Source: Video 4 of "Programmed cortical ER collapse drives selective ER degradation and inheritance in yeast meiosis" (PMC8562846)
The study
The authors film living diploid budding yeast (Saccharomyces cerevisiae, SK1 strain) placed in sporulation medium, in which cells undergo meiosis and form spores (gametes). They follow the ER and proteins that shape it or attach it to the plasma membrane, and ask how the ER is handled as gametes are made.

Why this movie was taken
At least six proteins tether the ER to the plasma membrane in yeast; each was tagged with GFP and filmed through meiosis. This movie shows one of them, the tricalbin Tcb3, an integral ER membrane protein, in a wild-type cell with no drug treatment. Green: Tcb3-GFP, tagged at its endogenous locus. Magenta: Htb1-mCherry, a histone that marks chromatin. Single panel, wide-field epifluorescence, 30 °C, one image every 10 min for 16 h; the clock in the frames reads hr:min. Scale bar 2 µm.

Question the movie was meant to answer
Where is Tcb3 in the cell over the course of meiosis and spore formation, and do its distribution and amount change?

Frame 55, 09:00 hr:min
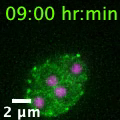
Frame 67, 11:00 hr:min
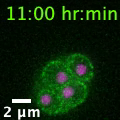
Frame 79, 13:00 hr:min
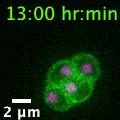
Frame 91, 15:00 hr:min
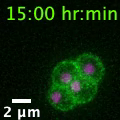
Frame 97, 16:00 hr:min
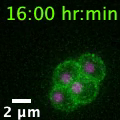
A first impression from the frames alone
The sudden rise in GFP signal at compaction may be dequenching after a pH change, not Tcb3 gain. Seen: signal is dim at 11:50 and clearly brighter at 12:20, both between spores and along rims. The notes measured a rise of about a quarter within one 10 min interval. Known: GFP is dimmed by acid and recovers at neutral pH, and vacuole rupture would be expected to release acid contents. Inference: GFP in or facing an acidified mother compartment could be partly quenched after 10:00, then brighten when the mother plasma membrane becomes leaky and pH equilibrates. This would make the jump a readout of loss of mother membrane integrity. The notes considered squeezing and optics but not pH. Simple concentration of residue and overlapping rims remain strong alternatives.

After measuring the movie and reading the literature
Brightening fits shrinkage better than acid relief
Late in yeast spore formation the leftover mother-cell material suddenly looks brighter as the remnant shrinks around the spores, and in three other spore sacs a red protein that hardly responds to acid brightened at the same step, so relief of acid dimming is probably not the main cause, although it was not tested directly for Tcb3.

Direct tests of acid relief (a pH sensor, a pH-insensitive Tcb3 tag, full z-stacks) cannot be run on these movies. What follows rests on pattern, repeats and an indirect red control.

Once yeast spores are enclosed, the mother's vacuole bursts and the remnant is digested. Here the cortical Tcb3 patches disappear around 9:40-10:00, and about two hours later green jumps. The reader asked whether this is GFP recovering from acid.

The jump is real. Between frames 73 and 74 total green rises 24%, about ten times the usual scatter, while histone-mCherry and background stay flat. The residue between spores gains up to 1.8-fold, spore areas less, and a ring at the old outline goes dark. The ascus loses about 11% of its half-maximum area in the same step, though some fixed thresholds show little change.

Brightening at compaction occurs in six further asci in four of five other movies; the one ascus in the fifth never compacts and shows no jump. Area loss coincides with it in four of four asci where it could be measured, this one included, although in one it largely reversed in the next frame.

mCherry is almost insensitive to pH. In three of three asci carrying it in the mother remnant, all with GFP-Ist2 rather than Tcb3, red brightened in the same spaces at the same step. Green/red changed by 0.91, 0.68 and 1.03 in neutral regions. Control pairs gave 0.84-0.97, so a green excess of about 8-14% remains possible in two of the three. Regions picked on green alone do favour green in those two, and in one the red later declines while green stays high. No clear dimming accompanies patch loss, but freed GFP could hide it.

Images are deconvolved three-slice projections or single slices, so drawing material inward can raise the total. Totals indeed vary from -5% to +24%. Simple geometry predicts only 1.2-1.4-fold concentration; attributing the rest to sampling is inference.

Shrinkage is seen; its cause, the pH of the residue and whether the GFP is still attached to Tcb3 are untested. Compaction is the best main explanation for this cell (about 80%); acid relief is a possible minor part.

The passages and figures examined, including every panel of this cell and strain found, do not discuss the jump. Ascus compaction following vacuole rupture is already in print, as is protease-resistant GFP. What remains is that the step takes one 10 min frame, hours after patch loss in this cell, and that late brightness is not evidence of more protein.

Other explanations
(1) Dequenching after a pH rise: about 8% as main cause, about 25% as a minor contributor. For: vacuole contents are acid and GFP is acid-sensitive (knowledge); local rise exceeds the simple volume estimate; the small possible green excess against controls. Against: mCherry brightens too in 3 of 3 asci; no dim step at patch loss in V4; in V7 left green rises about 10% then (263k to 289k), although GFP freed from patches could mask a dip. Not excluded for Tcb3. (2) New Tcb3 synthesis: <2%; too fast, gain mainly outside spores. (3) Lamp, exposure or display: about 1%; background and mCherry flat. (4) Refocus or rotation: about 10% as contributor; one nucleus moves, total Htb1 unchanged. (5) Broad autofluorescence of the collapsed remnant: about 10% as contributor. It would raise both channels in V10 and V11, and no movie without mCherry was available as control; in V4 non-nuclear red rises only 8.1 to 8.9 display units, and display scaling differs between movies.

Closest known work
Nearest: PMC10890087 (opened), a review stating that spore maturation involves rupture of the mother vacuole, leading to digestion of incompletely developed spores and compaction of the ascus. Same event; no timing or fluorescence jump given in the passages read. What remains: the speed of the step and the warning about brightness. PMC6711709 (opened): vacuolar lysis removes excluded material, and protease-resistant free GFP accumulates; explains residual GFP, no compaction jump. PMC6993124 (opened): mother autolysis by vacuolar rupture; no pH or GFP readout in passages read. PMC2743993 (opened): GFP leaking from mutant spore walls persists in ascal cytoplasm at 20 h. PMC6086885 (abstract only): yeast ER and cytosol pHluorin, a possible tool. No paper on pH-dependent brightening at ascus compaction was found in seven searches.

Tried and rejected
Global intensity artefact: rejected by flat background and mCherry. Simple volume concentration: not enough by itself. Regions chosen on one colour favoured that colour in most cases, so a neutral region was used; its no-collapse controls also gave rises of 1.1-1.4 by selection, so exact folds are not claimed. V11 is partly saturated (6-8% of pixels at least 250), so its ratio is weak. V10 and V11 have one image per 30 min. V10 area measurement failed because the mask merged with neighbours. Totals disagree between asci: V4 +24%, V6 about +10 to 14%, V7 -3% and -2%, V10 cell 1 +17% and cell 2 -5%, V11 -2%. Boxes may include neighbours.

